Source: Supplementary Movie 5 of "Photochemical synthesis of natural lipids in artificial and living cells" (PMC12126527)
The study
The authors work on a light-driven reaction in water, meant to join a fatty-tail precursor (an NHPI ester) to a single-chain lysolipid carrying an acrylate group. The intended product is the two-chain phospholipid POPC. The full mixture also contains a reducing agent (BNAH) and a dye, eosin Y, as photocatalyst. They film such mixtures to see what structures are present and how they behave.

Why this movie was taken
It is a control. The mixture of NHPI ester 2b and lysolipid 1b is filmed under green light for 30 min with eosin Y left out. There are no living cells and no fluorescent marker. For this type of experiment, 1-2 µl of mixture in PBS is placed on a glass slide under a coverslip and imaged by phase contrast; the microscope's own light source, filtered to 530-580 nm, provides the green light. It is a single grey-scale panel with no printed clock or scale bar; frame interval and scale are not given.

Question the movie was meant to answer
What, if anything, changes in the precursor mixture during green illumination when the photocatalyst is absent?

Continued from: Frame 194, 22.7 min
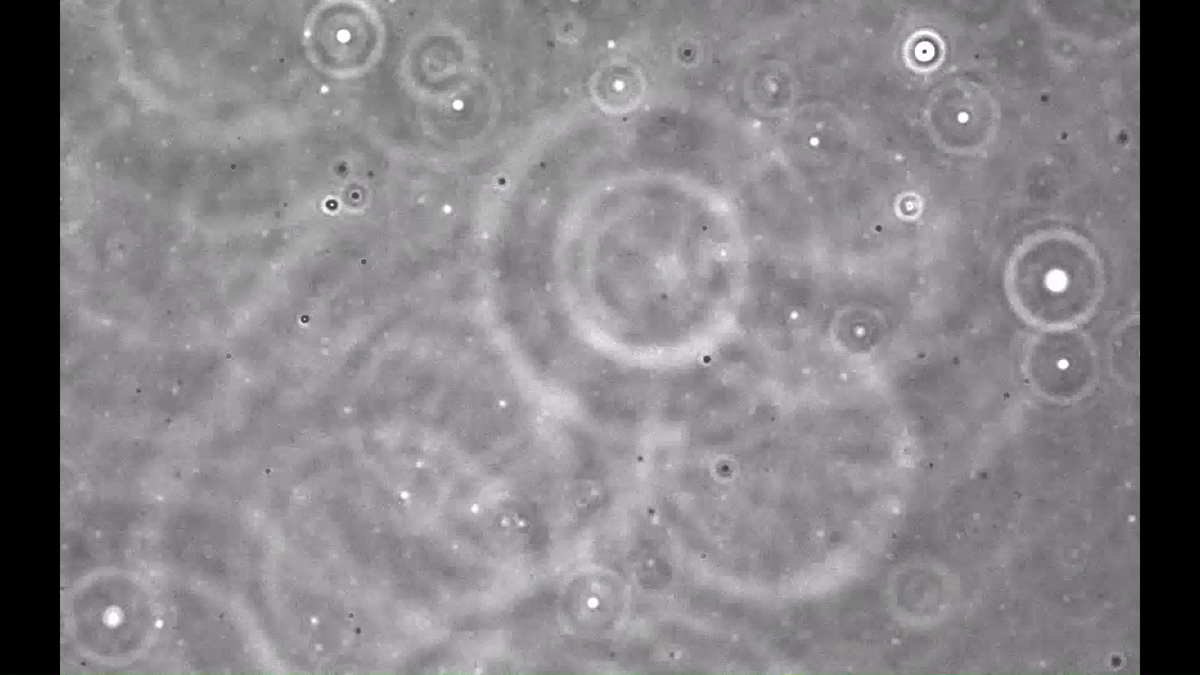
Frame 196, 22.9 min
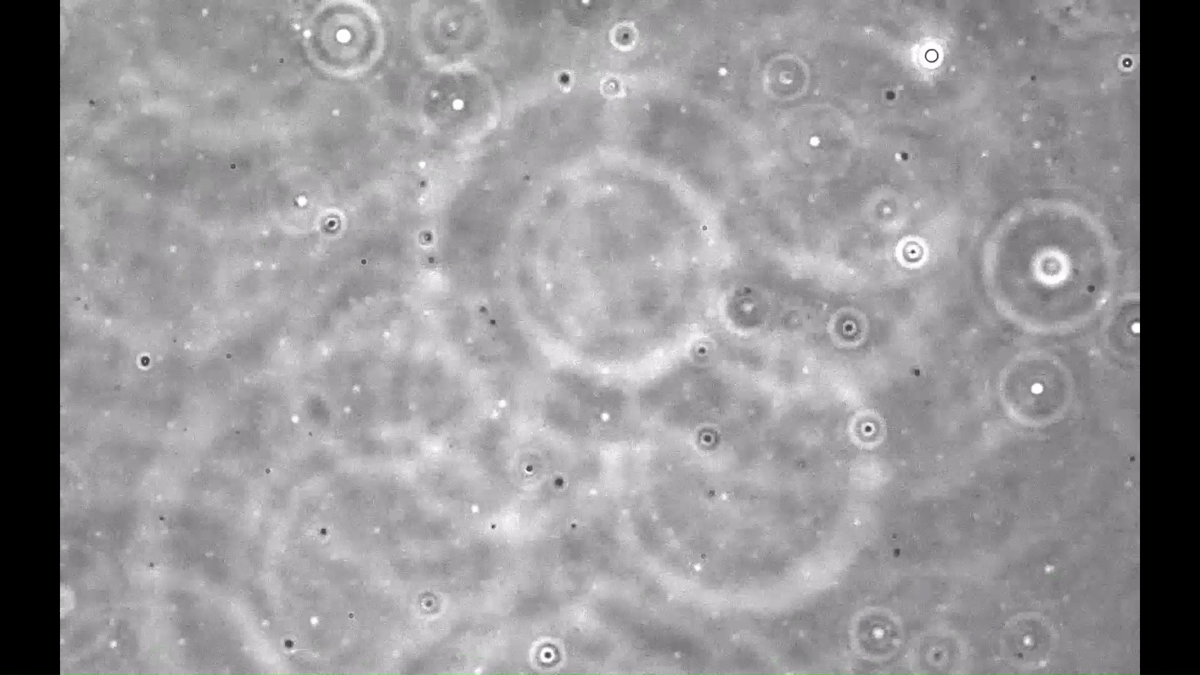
The precursor dispersion is still only being moved through the film, with neighbouring droplets changing depth independently. The droplet behind the giant double ring drifts left while its ring widens and blurs, as expected for a droplet moving farther out of focus. This supports the earlier reading over a growing vesicle, although a defocused vesicle could blur in a similar way.

The large droplet near the right edge turns from a solid bright core into a pale-centred ring with a wider halo. At upper right, another droplet shrinks from broad rings to a compact, dark-rimmed body, probably nearing focus. The attached droplets barely change, so the droplets themselves, not the focus, probably moved.

The right-edge droplet's halo overlaps a smaller neighbour's at 22.8 min, and the two have separated by 22.9 min. The defocused body over the attached droplet also moves off, leaving it in place. Neither encounter shows fusion, and I see no convincing vesicle without eosin Y.

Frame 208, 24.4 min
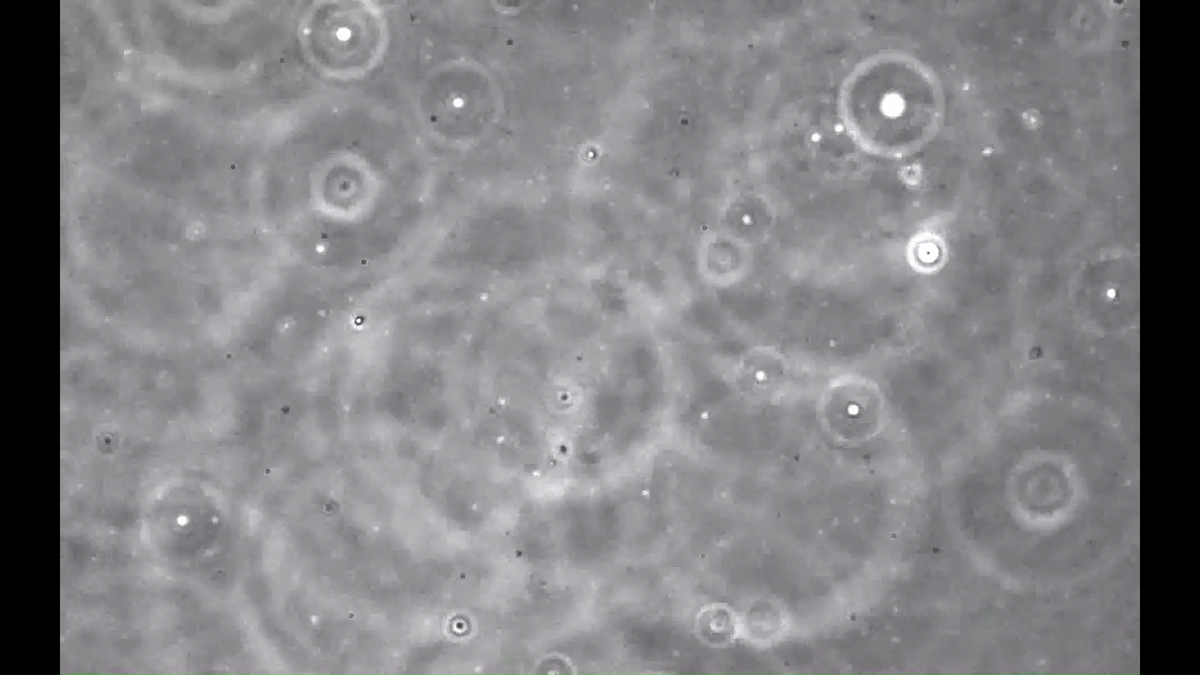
The precursor dispersion is still being transported rather than converted, and the currents have turned again. The droplet behind the giant ring stops drifting left and sinks downward, then moves left again after about 23.6 min. Its ring breaks into several uneven arcs and becomes diffuse, while specks cross it freely. A deeply defocused droplet explains this better than a bilayer disassembling.

The large right-edge droplet can be followed as it moves left: its wide ring becomes a compact bright body by 23.4 min, a small dark-rimmed one at 23.6 min and a ringed core again by 23.9 min. It is very probably the bright, narrow-haloed droplet now at upper right. One body has thus passed through ring, core and rim within about a minute, as expected when a refractile droplet crosses focus. Meanwhile, a pale-ringed droplet comes in from the right and moves down and left, and another large one enters from above.

The two attached droplets and the tethered one hold position, and a slight shared widening of their halos at about 23.6 min marks a small focus shift. A mobile droplet's halo overlaps one attached droplet at 23.6 min, apparently passing by and leaving it unchanged. Two droplets low in the field now adjoin but remain distinct. I see no fusion or convincing vesicle, consistent with little POPC forming without eosin Y.

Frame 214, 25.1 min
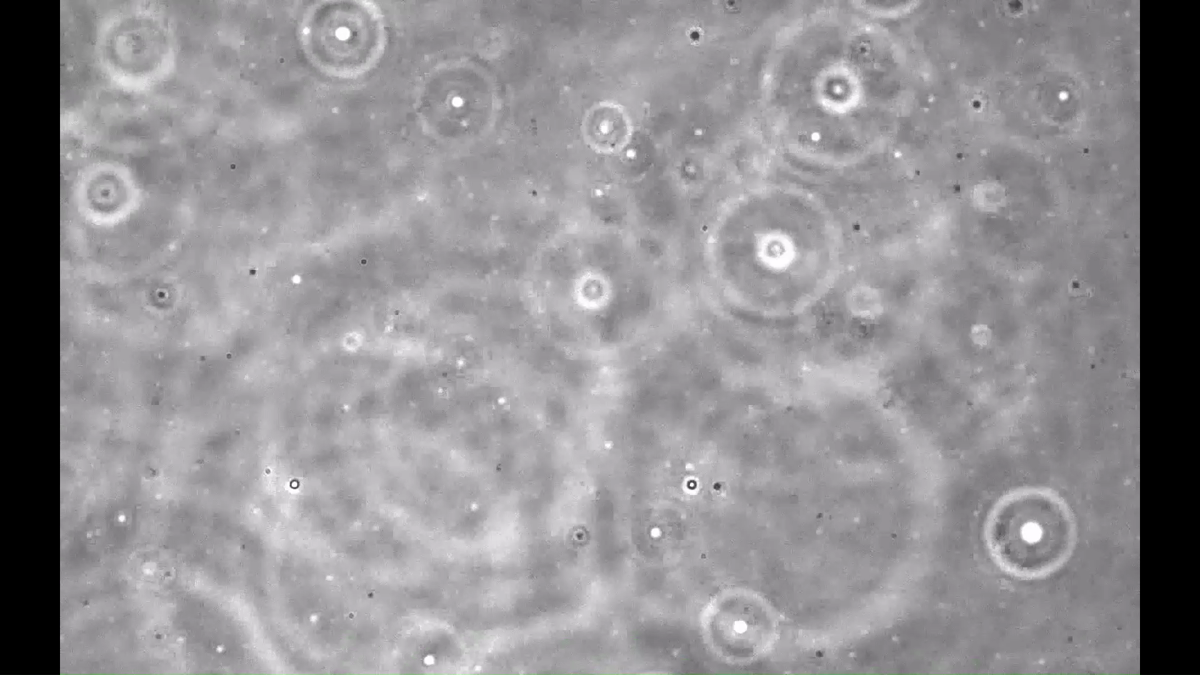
The precursor dispersion is still being transported, and one droplet now shows how a single body can mimic several structures. The bright, narrow-haloed droplet at upper right has a thin dark rim by 24.6 min, then a solid bright core, and from 24.8 min a widening ring as it drifts left. This fits a refractile droplet moving through focus, not a membrane forming and swelling.

The large droplet above it also drifts left overall and loses focus, whereas the one near the right edge ends more compact, so droplets change depth independently. The left-hand droplet likewise moves left, suggesting leftward flow across the upper film. Two attached droplets hold still.

The adjoining pair low in the field shows only one body by 24.5 min. It is no larger, so separation or overlap is likelier than fusion. Two tiny dark-rimmed bodies at 25.1 min resemble vesicles but are probably small droplets near focus. I see no convincing vesicle without eosin Y.

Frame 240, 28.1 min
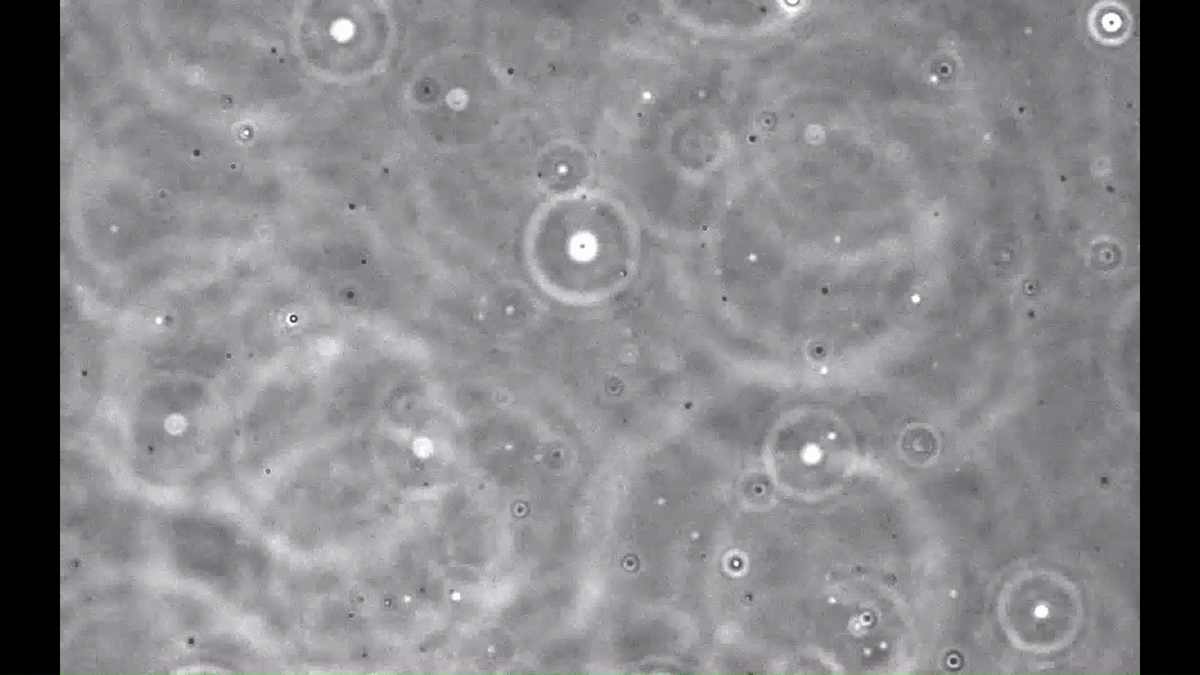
The precursor dispersion is still being carried by unsteady currents close to the end of the 30 min exposure, and it has not converted. Two large neighbouring droplets near the centre first move down and left together, so a local current carries both. The lower one fades out of focus by about 26.7 min. The upper one can be followed frame by frame as it drifts left: its solid core opens into a pale ring by about 25.9 min, is solid again at 26.9-27.1 min, opens once more and is solid at 28.1 min. This repeated, reversible change fits one refractile droplet moving in depth, not a vesicle that swells and collapses. The large right-hand droplet drifts left until 27.1 min, after which its identity is uncertain.

The three attached droplets hold their places, but between 25.2 and 25.3 min their halos widen by about a third at once and their sharp points broaden into pale discs or larger cores. This abrupt, shared step means the focus was shifted again, not that the droplets swelled. It also hides most of the fine specks on the glass. Thin dark-rimmed bodies appear briefly at 27.1 and 28.1 min, probably small droplets near focus.

A few small bodies lie close together low in the field at 28.1 min, which could be weak clustering or chance overlap. I see no fusion or convincing vesicle without eosin Y.

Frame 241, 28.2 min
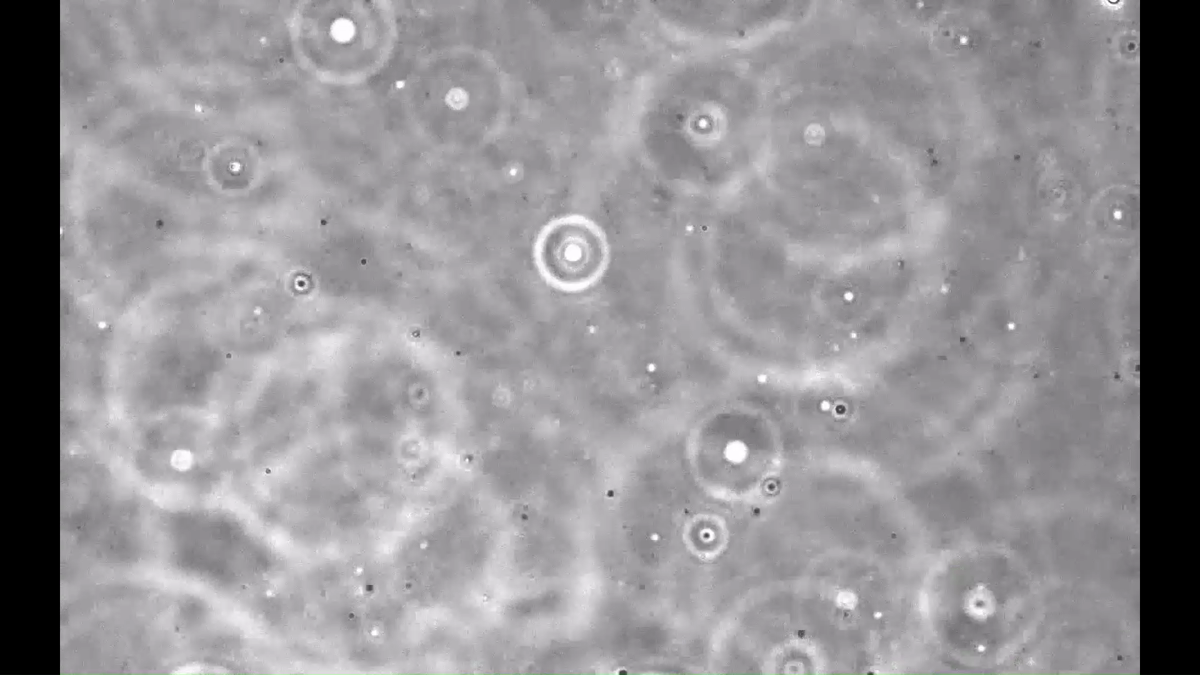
The precursor droplets are still being carried at different speeds and depths over these few seconds, and none converts into another structure. Two large droplets on the lower right probably move left, one with its core and halo nearly unchanged and the other with its solid core opening into a small ring. The central droplet barely shifts sideways, but its broad halo contracts and an inner ring appears around a smaller core. The three attached droplets look almost the same, so focus was probably steady and the central droplet itself changed depth. Its nested rings resemble a multilayered vesicle, but diffraction from a refractile droplet explains them better.

The close group low in the field is no longer recognisable, which favours chance overlap or brief contact over stable clustering. No merged body clearly replaces it, though the flow could have carried it off. I see no fusion or convincing vesicle, so without eosin Y there is still no visible sign of POPC assembly.

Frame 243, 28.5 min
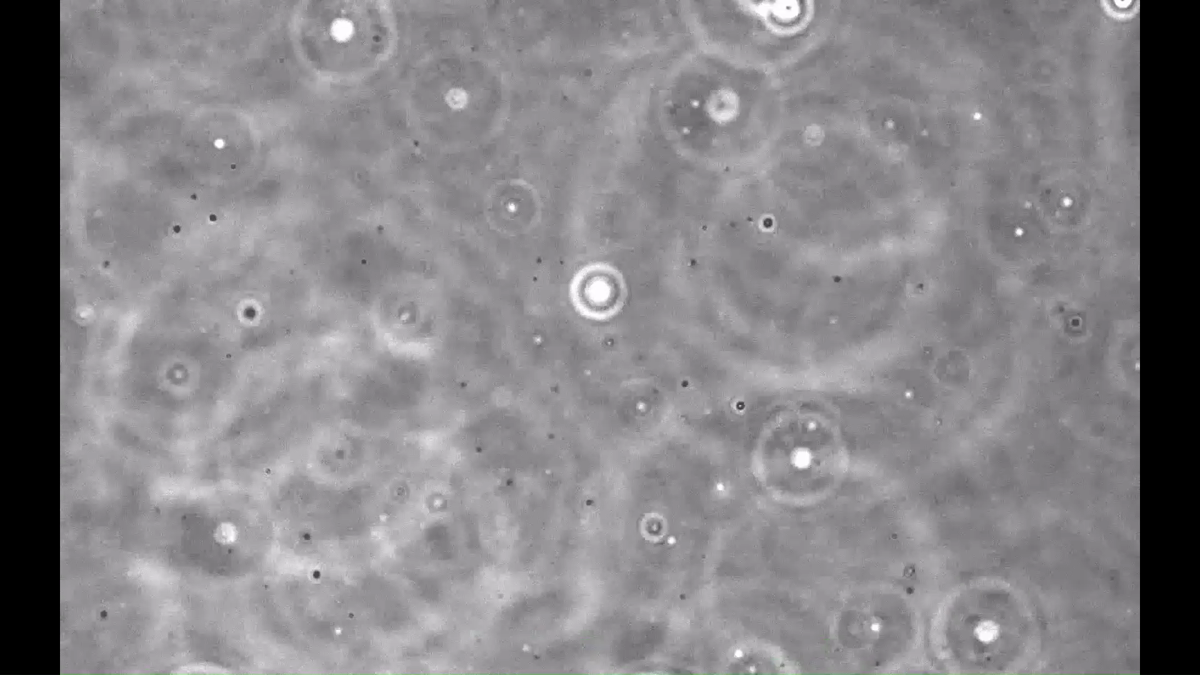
The currents in the film have turned again, and they still move the precursor droplets without converting them. The central droplet first moves downward and then right. The large lower-right droplet, the lower-left one and the upper one all shift right to different extents, reversing the recent leftward drift. The three attached droplets stay put and look unchanged, so this is flow within the film rather than stage or focus movement.

With focus steady, the central droplet's shrinking halo and the merging of its nested rings into a solid core again point to one refractile droplet changing depth, further weakening the multilayered-vesicle alternative. A droplet low on the right also regains a solid core.

Several specks gather in a bright patch on the lower left at 28.4 min, but only separate small bodies remain nearby at 28.5 min, favouring brief overlap or loose contact over fusion. Two bright bodies adjoin at the top edge, too cropped to judge. I see no convincing vesicle without eosin Y.

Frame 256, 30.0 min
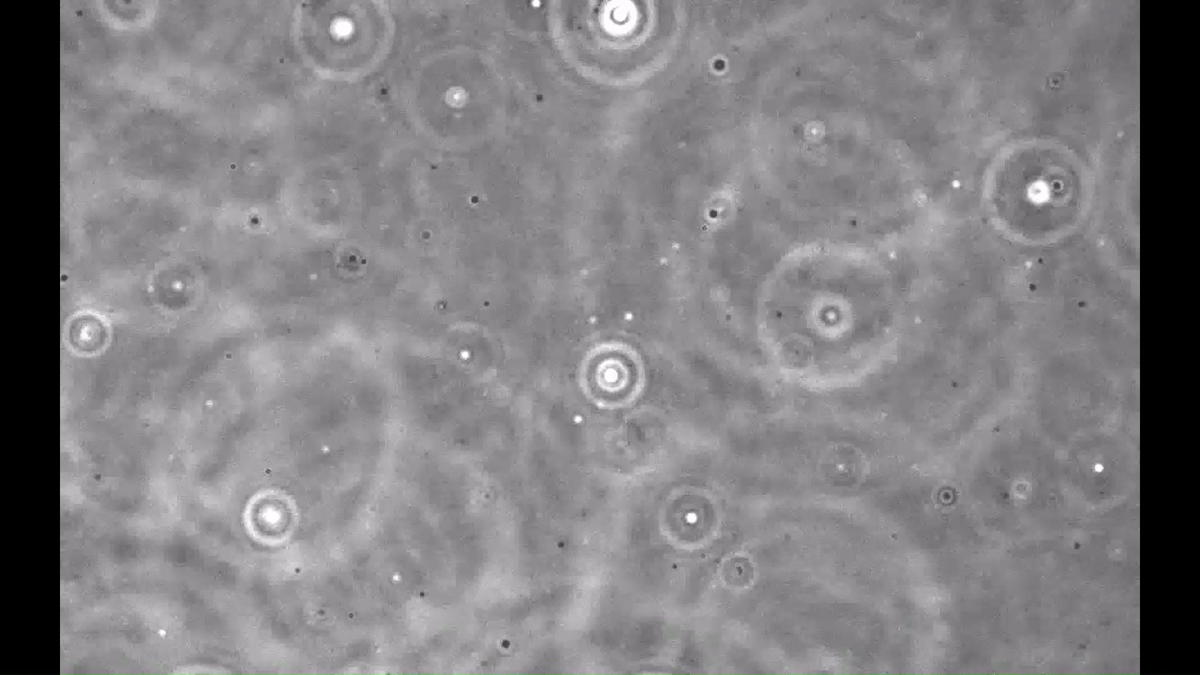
At the end of the 30 min exposure, the precursor dispersion is still droplets carried by flow, with no visible conversion. The central droplet, which can be followed from frame to frame, gives the clearest test: its solid core becomes a thin dark rim by 28.9 min, regains a bright core and wide halo by 29.2 min, shows the rim again at 29.8 min and nested rings at 30.0 min. The three attached droplets stay nearly unchanged, so focus held steady. A repeatable, reversible sequence fits a refractile droplet crossing focus twice, not a membrane forming and dissolving.

That droplet moves down and right until 28.8 min, briefly back up, then down and finally left, while a large one near the right edge sinks slowly, so local currents still differ. A dark-ringed body overlaps the latter's halo without visible fusion.

Across the movie, green light without eosin Y moves precursors but produces no convincing vesicles. This is consistent with a need for the photocatalyst, although phase contrast cannot exclude traces of POPC or very small vesicles.

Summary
The lysolipid has one tail and the NHPI ester is poorly water-soluble, so the ester probably forms oil-like droplets coated by lysolipid. In the full mixture, excited eosin Y and BNAH should reduce the ester to a carbon radical that adds to the lysolipid's acrylate, giving bilayer-forming POPC; this route is established for other NHPI esters and acceptors (PMC10896223). Here the photocatalyst is missing.

At 0.0 min the precursors are already separate droplets and specks, and at 30.0 min they still are. In between, slow currents carry them and change direction several times (about 13, 16, 23 and 28 min). Droplets also move in depth, turning from bright cores into rims and rings and back (18.6-19.5, 23.1-25.1, 25.1-28.2 and 28.5-30.0 min), which fits refractile bodies crossing focus. Two droplets near the top keep the same spacing throughout while shifting together by about a third of it, so they are stuck to glass that drifted slowly. Their halos narrow gradually, then widen in sudden shared steps at about 14.4, 22.4, 23.6 and 25.3 min, as expected if the focus drifted and was reset. I saw no clear fusion, budding or vesicle formation.

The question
Without eosin Y, the precursor mixture moves under green light but does not visibly change into another structure. The frames at 0.0, 10.9, 19.8, 25.1 and 30.0 min all show droplets, specks and defocused halos. Vesicle-like rings (14.7, 21.8 and 30.0 min) are better explained by defocus, especially since the 28.5-30.0 min sequence reverses while the attached droplets barely change.

The companion movies support this. The reaction movie (Supplementary Movie 1) starts with similar droplets and halos, but an irregular dark-outlined body is present by about 4.5 min, it becomes a vesicle with a clear interior, and many vesicles follow. None of that kind appears here. The dark control (Supplementary Movie 4) shows only droplets, specks and halos, much like this movie. Phase contrast still cannot exclude traces of POPC or very small vesicles, free droplets leave view, and BNAH's presence here is unclear.

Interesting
First, droplets meet repeatedly without clear fusion. Two large ones overlap and part several times between 5.5 and 7.2 min, and others overlap at 7.6-8.1, 10.9 and 19.8 min. A lysolipid coat may stabilise them. I am moderately unsure, because many encounters may be overlap at different depths. Varying the lysolipid concentration and imaging in three dimensions would test this.

Second, a few droplets stay on the glass while neighbours flow past, and one shifts as if loosely tethered. Adhesion may depend on the lipid coat. Attachment of the two fixed droplets is nearly certain, but its cause is a guess. Passivated slides and different lysolipid levels would test it.

Third, fine specks fixed to the glass become about four times more numerous between 2-4 and 21-22 min, compared at the same focus. Their sudden appearance at 14.4 min and loss after 25.3 min, in contrast, follow focus steps. Small particles probably settle and stick; the dark control also carries many such specks, so light is not needed for them to be there. I am fairly sure of the increase, less of its cause. Matched-focus counts in light and darkness, with chemical analysis for POPC, would separate settling from slow chemistry.

